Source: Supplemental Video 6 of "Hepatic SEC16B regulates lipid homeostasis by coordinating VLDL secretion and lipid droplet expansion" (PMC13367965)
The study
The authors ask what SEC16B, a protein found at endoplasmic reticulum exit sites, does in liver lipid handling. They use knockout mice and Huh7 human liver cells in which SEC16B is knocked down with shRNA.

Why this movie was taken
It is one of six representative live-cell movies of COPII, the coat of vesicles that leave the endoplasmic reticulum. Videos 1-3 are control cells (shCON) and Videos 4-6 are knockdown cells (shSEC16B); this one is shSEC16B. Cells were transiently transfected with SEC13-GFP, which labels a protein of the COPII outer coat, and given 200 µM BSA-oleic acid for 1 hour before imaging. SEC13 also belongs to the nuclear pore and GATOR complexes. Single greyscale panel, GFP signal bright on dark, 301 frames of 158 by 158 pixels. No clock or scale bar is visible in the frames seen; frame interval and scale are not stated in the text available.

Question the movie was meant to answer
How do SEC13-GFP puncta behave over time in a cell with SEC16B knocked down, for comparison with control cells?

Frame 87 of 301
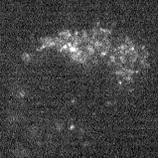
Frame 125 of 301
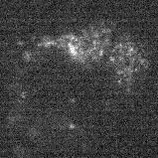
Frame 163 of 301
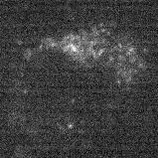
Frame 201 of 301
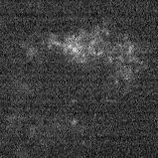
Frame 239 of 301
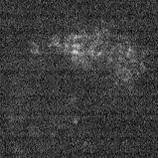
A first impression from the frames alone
A rod-like SEC13 element turns in one direction while staying in place. The spot begins oblique, lies nearly flat around frames 69-103, is steep by frames 112-129, then leans over and is nearly flat again around frames 206-215. According to the notes it passes through the angles between, keeps one sense of rotation for roughly 220 degrees, then swings back. An anchored site would be expected to wobble rather than turn so far. Candidates are a short coated tubule or ERGIC element turned by a motor or by twisting ER, two unresolved sites circling one another, or sites moving round a small droplet. Because the ends look alike, and a neighbour appears beside it from about frame 146, identity swaps could imitate part of the later turn.

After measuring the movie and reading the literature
A tiny pair of ER exit spots turns
In one cell with SEC16B knocked down, one elongated bright spot out of 65 followed in six movies, probably two neighbouring ER exit sites, turned clockwise by about 230 degrees in under three minutes, but one such object cannot tell a driven turn from random wandering.

What could not be tested comes first. There is no marker for ER, droplets or microtubules, no drug, and no synthetic cross-fade control, so cause and linkage are open, and the case is one object in one cell.

The turn itself is there. A small elongated SEC13 object lies between the arc and the looser cluster. A rod fitted in ten-frame windows goes from +55 degrees near frame 60, through nearly horizontal at frames 76-100 and vertical near 125, to -169 degrees near 225, with bootstrap errors mostly of 1-7 degrees. At one frame per second this is about 1.4 degrees per second, with about 100 degrees in 24 seconds at its fastest. Short averages show the intermediate angles.

The reader's refuter was fixed spots that only trade brightness. Over frames 93-132, two moving spots beat two, three or four fixed ones. That covers about 100 of the 231 degrees; the rest depends on continuity of the fit. Two close spots describe the object better than a uniform line in most periods, but the line wins at 141-175, when a neighbour crowds it, and the profile barely dips. So 'rod' is better read as a probable pair, about 3.2 pixels apart. 'In place' is loose: the centre moves under a pixel in the fast turn but six pixels over the interval. A neighbouring site changes bearing by at most 25 degrees through frame 253, far less than the pair.

A sustained one-way turn is not established. The pair moves the other way before frame 60 and swings back after 230. With step signs shuffled, 2.7-4.2% of walks go as far, and this was the most striking of 65 tracks. Against that, 21 of 29 steps go one way. Four of 65 objects passed 180 degrees, but only this one did so smoothly; none of 49 in the other five movies did, though the control movies are poorer. Nothing can be said about SEC16B.

My explanation is two sites wandering around each other, perhaps on a shared membrane (60%). A single element being turned, sites moving round a droplet, or exchange of a site around frames 101-111 or 141-200 remain possible.

The paper tracks centroids in 90-second segments; Supplemental Figure 6 plots speeds and distances, not angle. Linked, wandering COPII puncta are known in plants and cargo rotation from nanorods. What is left is one turning SEC13 pair in a human cell: real, modest, a new case of a known kind.

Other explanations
1. One rigid short tubule or coated/ERGIC element turned by a motor or twisting ER (~15%). For: near constant length, continuous turn, flat-topped profile, line model wins at f141-175. Against: two spots fit better in most periods; shortening at f107-109. Motor and ER twist untested.
2. Two sites moving round a small unlabelled droplet or Golgi/ERGIC element (~10%). For: oleic acid given; near constant separation; centre nearly fixed in f100-150. Against: no ring or clear central gap seen, though blur could hide one. Untested: no droplet channel.
3. Exchange of an end or arrival of a third site imitating part of the turn (~11%, mainly f101-111 and f141-200). For: compact at f104-109; neighbour from ~f130; ends nearly equal in brightness at f52-100, f141-176 and f206-230; four fixed spots come within 42 BIC of a moving rod, and were fitted from only six starts. Against: they lose to two moving spots by 194; smooth 3-frame averages; A1 brighter than A2 at f111-140 (1.30), f177-205 (1.23), f235-270 (1.32).
4. Cytoplasm shear or drift (~2%). For: relative to f60 the arc shifts +6 px and the cluster -2 px in x by f280; neighbour bearing varies from -23 to -48 deg over f3-253, including +19 deg between f53 and f78. Against: that is about a tenth of the turn and mostly in the opposite sense.
5. Noise, compression or bleaching (~2%): bootstrap SD mostly 1-7 deg.

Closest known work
Nearest opened: PMC7322076 (passages): Arabidopsis SEC16/COPII puncta, with Brownian-like wandering, capture by Golgi stacks, and rings ~1.5 um across that stay together while moving. Same: linked puncta that wander. Differs: plant; no turning pair in the passages read.
PMC5638882 (opened passages): gold-nanorod cargo rotating in living cells, including in-plane rotation and a turn at a pause. Same: rotation in a cell. Differs: endocytic, probe-labelled, faster.
PMC6517409 (opened passages): mammalian exit sites ~400 nm with several COPII structures, fixed cells; no orientation over time.
Abstracts only: PMC11304332 and PMC9512794 (endosome and phagosome angular motion), PMC9767927 (kinesin-coated nanorods turning one way in vitro), PMC10112967 (ERES components fusing into Sec bodies).
Left as new: one SEC13-positive pair in a human cell whose axis turns ~230 deg. Nine searches showed no paper describing this; older COPII live-imaging papers outside the open collection were not checked.

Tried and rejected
Static spots alternating in brightness: rejected for f93-132 only. Drift or local frame rotation as the cause: too small. End-swap jumps: none in the fast turn. Noise-driven angle: bootstrap. One-directional rotation: not established. Same behaviour in other objects and movies: none equally smooth. Link to SEC16B knockdown: untestable with one object in one cell. Caveats: BIC treats pixels as independent (neighbouring-pixel noise correlation ~0.1), and the line model was started from the two-spot track. Checks failed with script errors and were rerun as 26 and 27.

